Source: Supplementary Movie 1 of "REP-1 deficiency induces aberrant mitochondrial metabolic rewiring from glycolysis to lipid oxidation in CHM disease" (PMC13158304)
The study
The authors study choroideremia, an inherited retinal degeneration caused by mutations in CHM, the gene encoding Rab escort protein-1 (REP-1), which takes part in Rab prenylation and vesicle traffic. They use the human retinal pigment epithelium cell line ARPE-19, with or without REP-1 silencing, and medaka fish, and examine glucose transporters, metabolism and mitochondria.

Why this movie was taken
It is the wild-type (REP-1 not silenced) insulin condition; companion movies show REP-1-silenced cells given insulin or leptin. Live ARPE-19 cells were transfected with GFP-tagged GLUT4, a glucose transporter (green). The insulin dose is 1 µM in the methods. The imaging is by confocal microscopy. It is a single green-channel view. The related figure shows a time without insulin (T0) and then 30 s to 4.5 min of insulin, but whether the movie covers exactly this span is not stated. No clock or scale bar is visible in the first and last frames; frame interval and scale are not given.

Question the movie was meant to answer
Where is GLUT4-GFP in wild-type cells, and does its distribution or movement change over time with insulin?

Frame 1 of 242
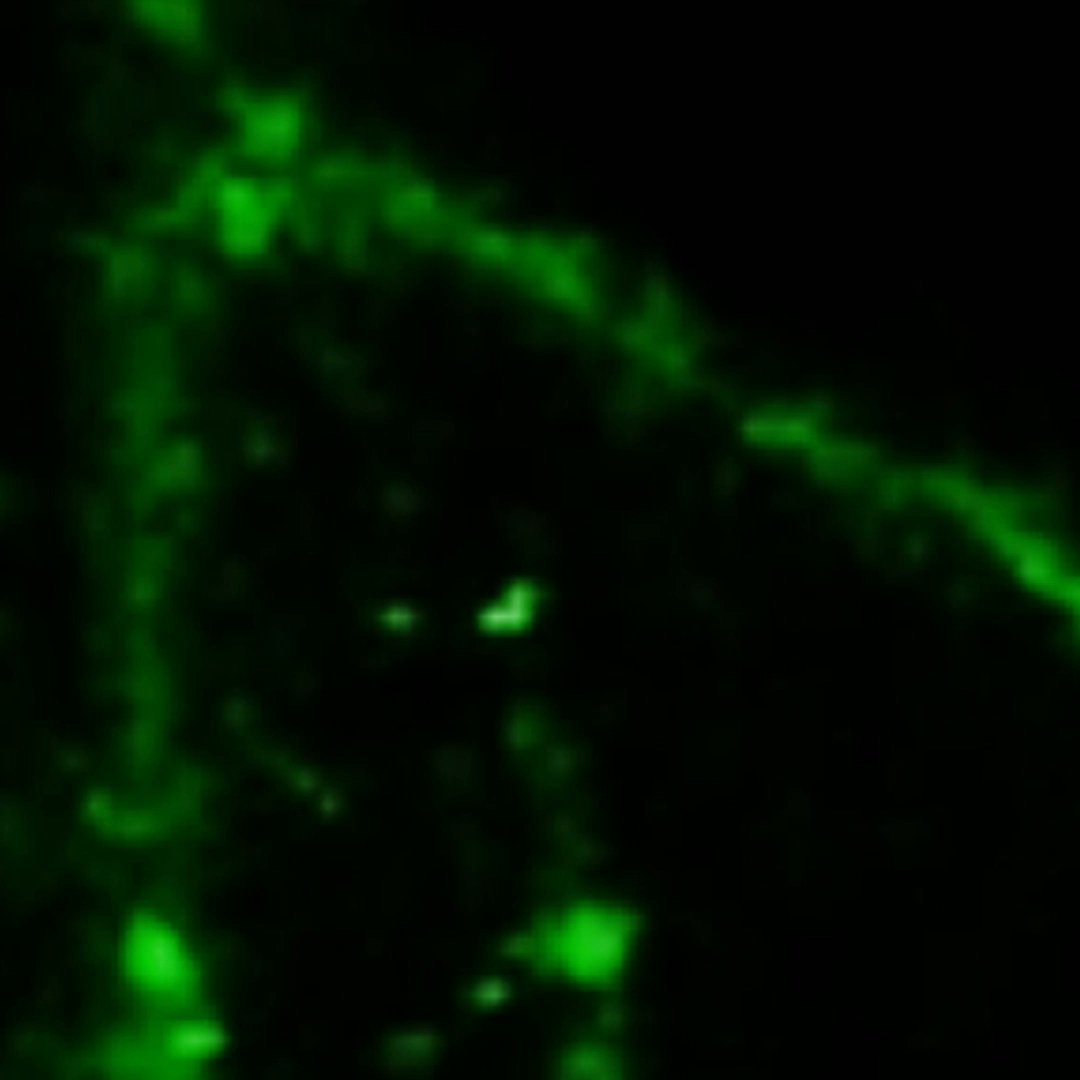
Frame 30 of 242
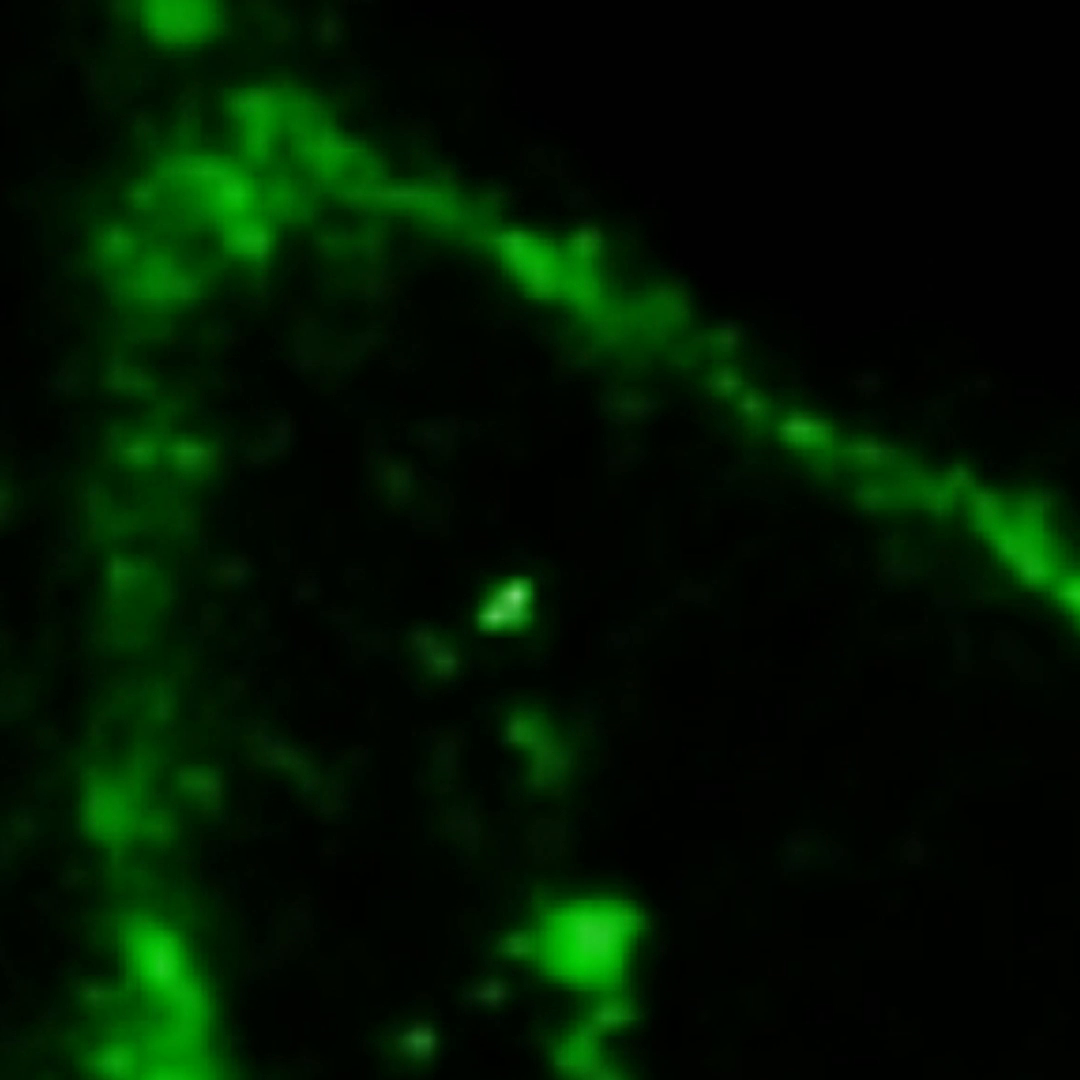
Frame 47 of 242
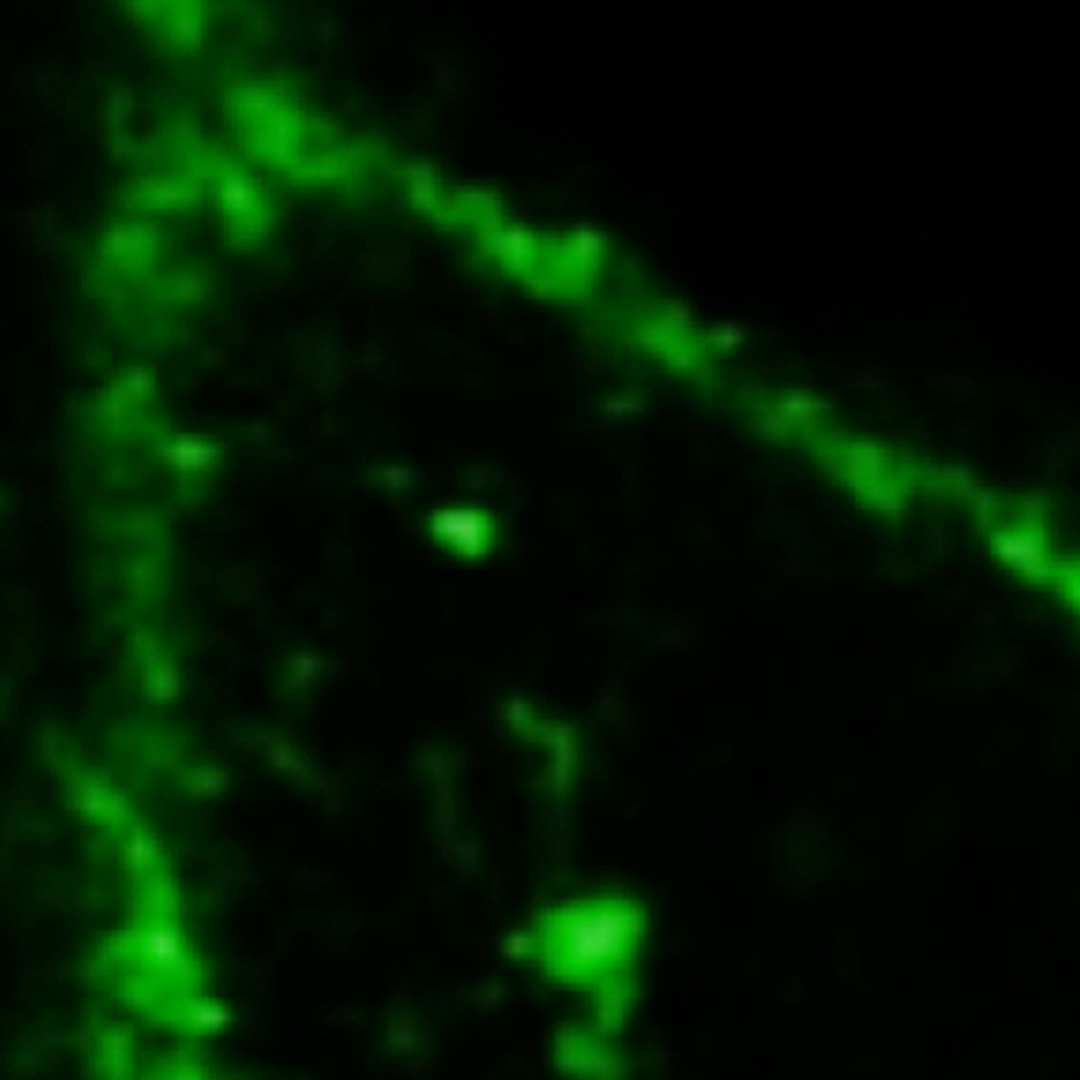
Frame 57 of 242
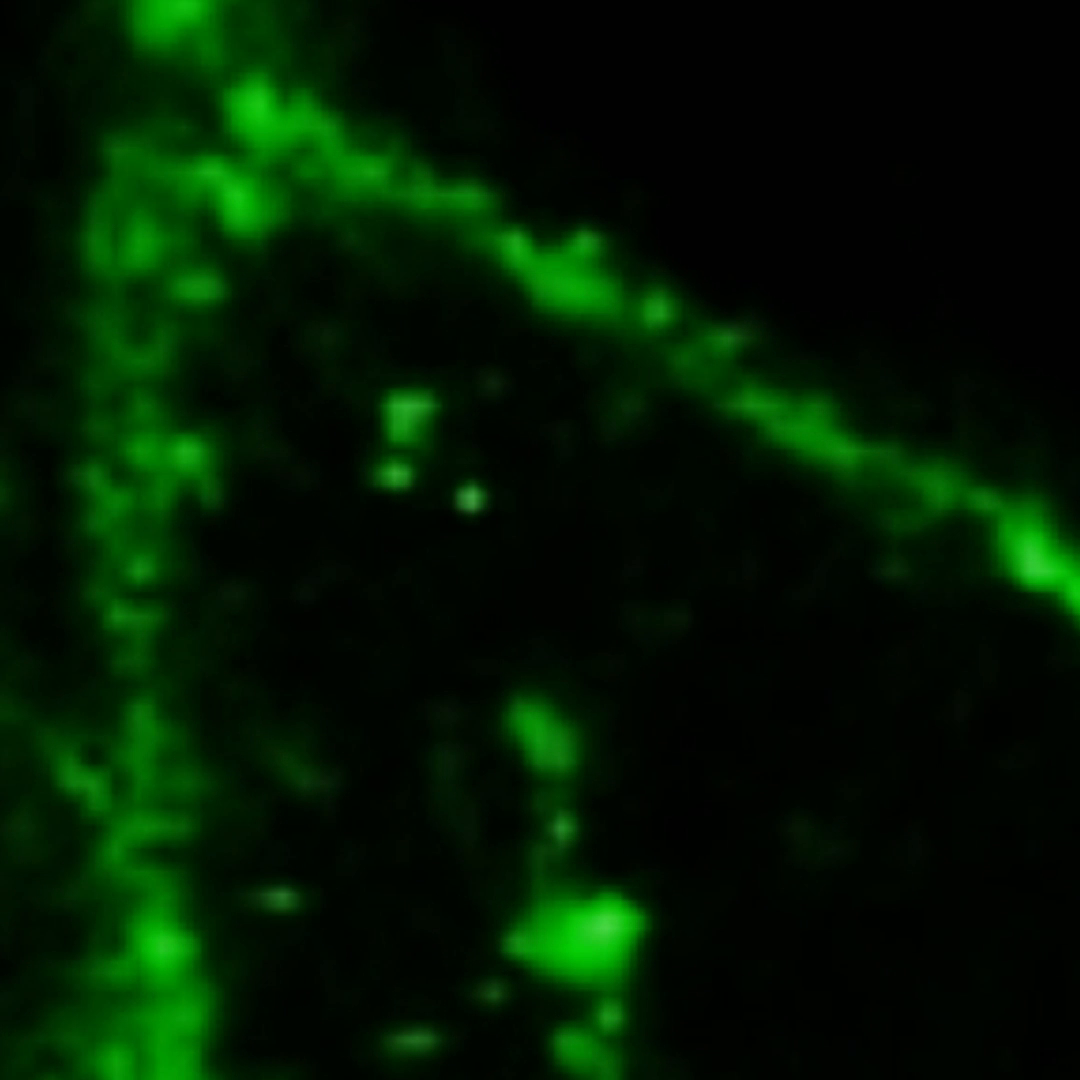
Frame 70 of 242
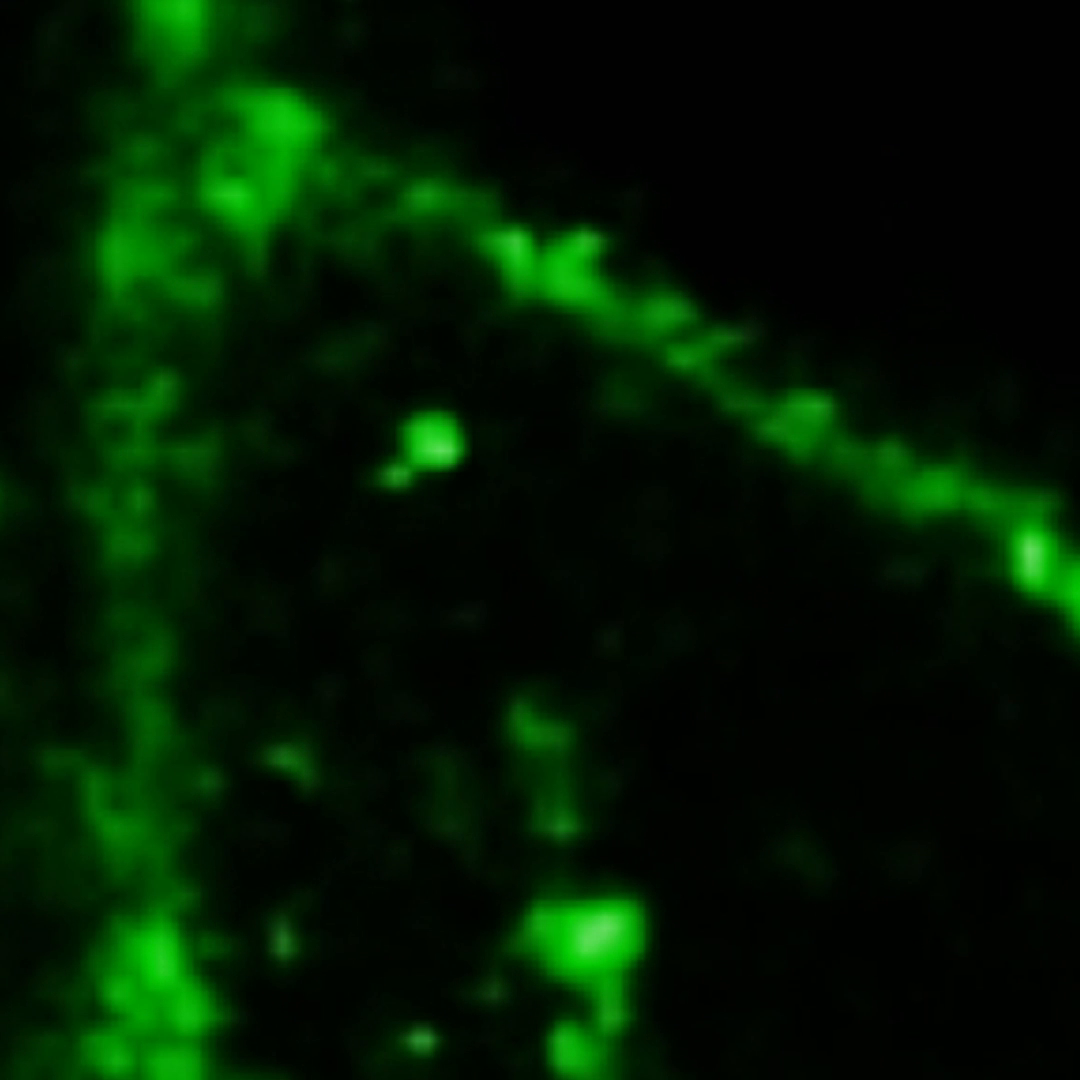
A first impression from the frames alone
A travelling GLUT4 endosome docks on a pre-existing fixed GLUT4 vesicle, stays attached by a changing tail, then leaves while the bead remains. Seen: a faint punctum occupies one site in early images (for example frames 21-42), before the compartment arrives around frames 49-56. From frame 70 to 111 the parked compartment points a knob or tail at that site. From frame 116 a separate bead is resolved there, and it is still there through frame 221 after the compartment has gone. The body appears to divide at frame 57 and is back in one mass by frame 70. Established: in other cell types, static GLUT4 vesicles can meet and fuse with travelling endosomes. Inference: this looks like prolonged, reversible docking or a partial fusion that does not consume the static vesicle, rather than shedding of a new vesicle. REP-1-dependent Rabs could set how long it lasts, which would give a measurable comparison with silenced cells. Overlap in one plane could mimic contact.

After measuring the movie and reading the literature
Glucose-transporter compartment pauses at a fixed bead, then leaves
In a single event in one living retinal pigment cell, a large moving compartment carrying the glucose transporter GLUT4 came to a spot already marked by a faint GLUT4 bead, stayed close to it for most of about 20 images and moved away, while a bead remained at the spot; whether the two ever touched is not known.

GLUT4 is held in small, often immobile vesicles and also travels in larger endosomes. The first reader saw a travelling compartment dock on a fixed bead, stay and leave it behind. The positions are right, for one event in one cell. Docking is not shown: that needs volume and two-colour data, which do not exist here.

The file holds 57 distinct images. Before the compartment arrives, a faint punctum marks one site in 6 of 10 images; after it leaves, in 19 of 20. Among 69 other detected spot positions in the interior, none persisted so well afterwards, and of 1,500 random positions only 4 matched the early figure. The compartment closes from 181 to 16 pixels in six images, then parks 29-43 pixels from the site at frames 66-112. Its 'tail' is centred on the bead site in 10 of 11 parked images. It backs off at frame 113, returns at 130 and is gone by 138. So shedding cannot be the sole origin of the bead, although one vesicle replacing another at a fixed site remains possible. The apparent division at frame 57 loses most in-plane signal, which soon returns, so it may be focus or shape.

Several measurements go against attachment. The compartment was almost as still at its starting place with no such bead. The bead brightened before arrival and later flickers with the cortex. It is bright in three images just after separation, beyond any halo, but not at the other separation. And the event does not repeat: a detector that finds it here finds none at 117 sites in the silenced insulin cell, and its only hit among 54 sites in the silenced leptin cell is cell cortex. A looser bead-and-body encounter there involves a moving bead.

I put real association at about 50%, fusion with exchange at 15%, and chance proximity at 30%. With one cell per condition and no stated interval, the roles of REP-1 and insulin are untested.

The paper's Fig. 5D boxes this compartment as GLUT4 migrating to the membrane; the passages I read mention neither bead nor pause. The nearest work, in adipocytes, measures insulin-triggered fusion of static GLUT4 vesicles with travelling endosomes and proposes repeated fusion and fission (PMC9010770). Kiss-and-run between endosomes is measured elsewhere (PMC9359993). What is left as new is one suggestive example in an RPE cell line. Fast volumetric two-colour imaging with photoactivation would decide it.

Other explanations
1. Chance proximity or overlap at different heights, about 30%. For: single plane, one event, no repeat in 2 movies, compartment also pauses where no bead is seen. Against: 11 images of close parking and one return to the same site.
2. Site rather than vesicle: different GLUT4 vesicles occupy one fixed place before and after, about 20%. Compatible with association, or with chance. For: early signal faint and intermittent (6 of 10), a second small spot 48 px off at s7 just before the site brightens at s9, bead brighter afterwards. Against: position agrees within about one source pixel, and the site is still marked at s10.
3. The compartment sheds a new bead: as sole origin of the site, unlikely (under 5%), because the site is marked in 6 of 10 images before arrival. Deposition of a fresh bead onto the same site, replacing the faint one, is not excluded.
4. Video artefact: repeats are real but do not create a site; compression and near-saturated display do limit brightness claims. Under 3% as the cause of the sequence.

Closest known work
Nearest: PMC9010770 (opened at passages; iScience 2022, 3T3-L1 adipocytes). Insulin triggers heterotypic fusion of very small static GLUT4 vesicles with travelling transferrin-receptor endosomes; the discussion proposes repeated fusion and fission with transit-hub endosomes. Same: static GLUT4 spot and travelling GLUT4 body under insulin. Differs: fusion is measured there with two colours; here there is one colour and no fusion test. Left as new: one imaged example in ARPE-19 in which a spot is still at the site after the travelling body leaves.
PMC9359993 (opened at passages; Nat Commun 2022, C. elegans and HeLa): reversible kiss-and-run of Rab5 and Rab11 vesicles on SNX1 endosomes with measured residence times, FERARI-dependent. Same: reversible association without consumption. Differs: not GLUT4, not RPE, many events with genetics.
Not opened, search text only: PMC8186482 (tethering and kiss-and-run in late endocytic organelles), PMC7060922 (GLUT4-GFP in HeLa). Searches on RPE returned no such contact.

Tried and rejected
- Repeat search with one detector in three movies: besides the known event, Movie 1 gave 5 other hits. (528,728) was viewed and is a stationary structure brightening and fading, with no traveller; three lie at the left cortex (104,804), (148,828), (200,288) and one by the corner store (328,344), not examined further, so further events there are not formally excluded. Movie 2 gave none; the Movie 3 hit is cortex.
- More fixed spots in the silenced insulin cell (44 persistent against 8-16 and 3-9; lag-20 recurrence 0.28 against 0.16 and 0.08): not taken as a REP-1 effect, because spot density differs (140 against about 80 per image), intervals are unstated and there is one cell per condition.
- Bead brightness as a readout of cargo transfer: rejected (rise before contact, link with cortex brightness; the other internal structure gave rho -0.37, p=0.11).
- Body halo as the cause of bright beads: rejected, ring control is 7-13 levels.
- Whole-image drift correction: unreliable late.
- First script failed.

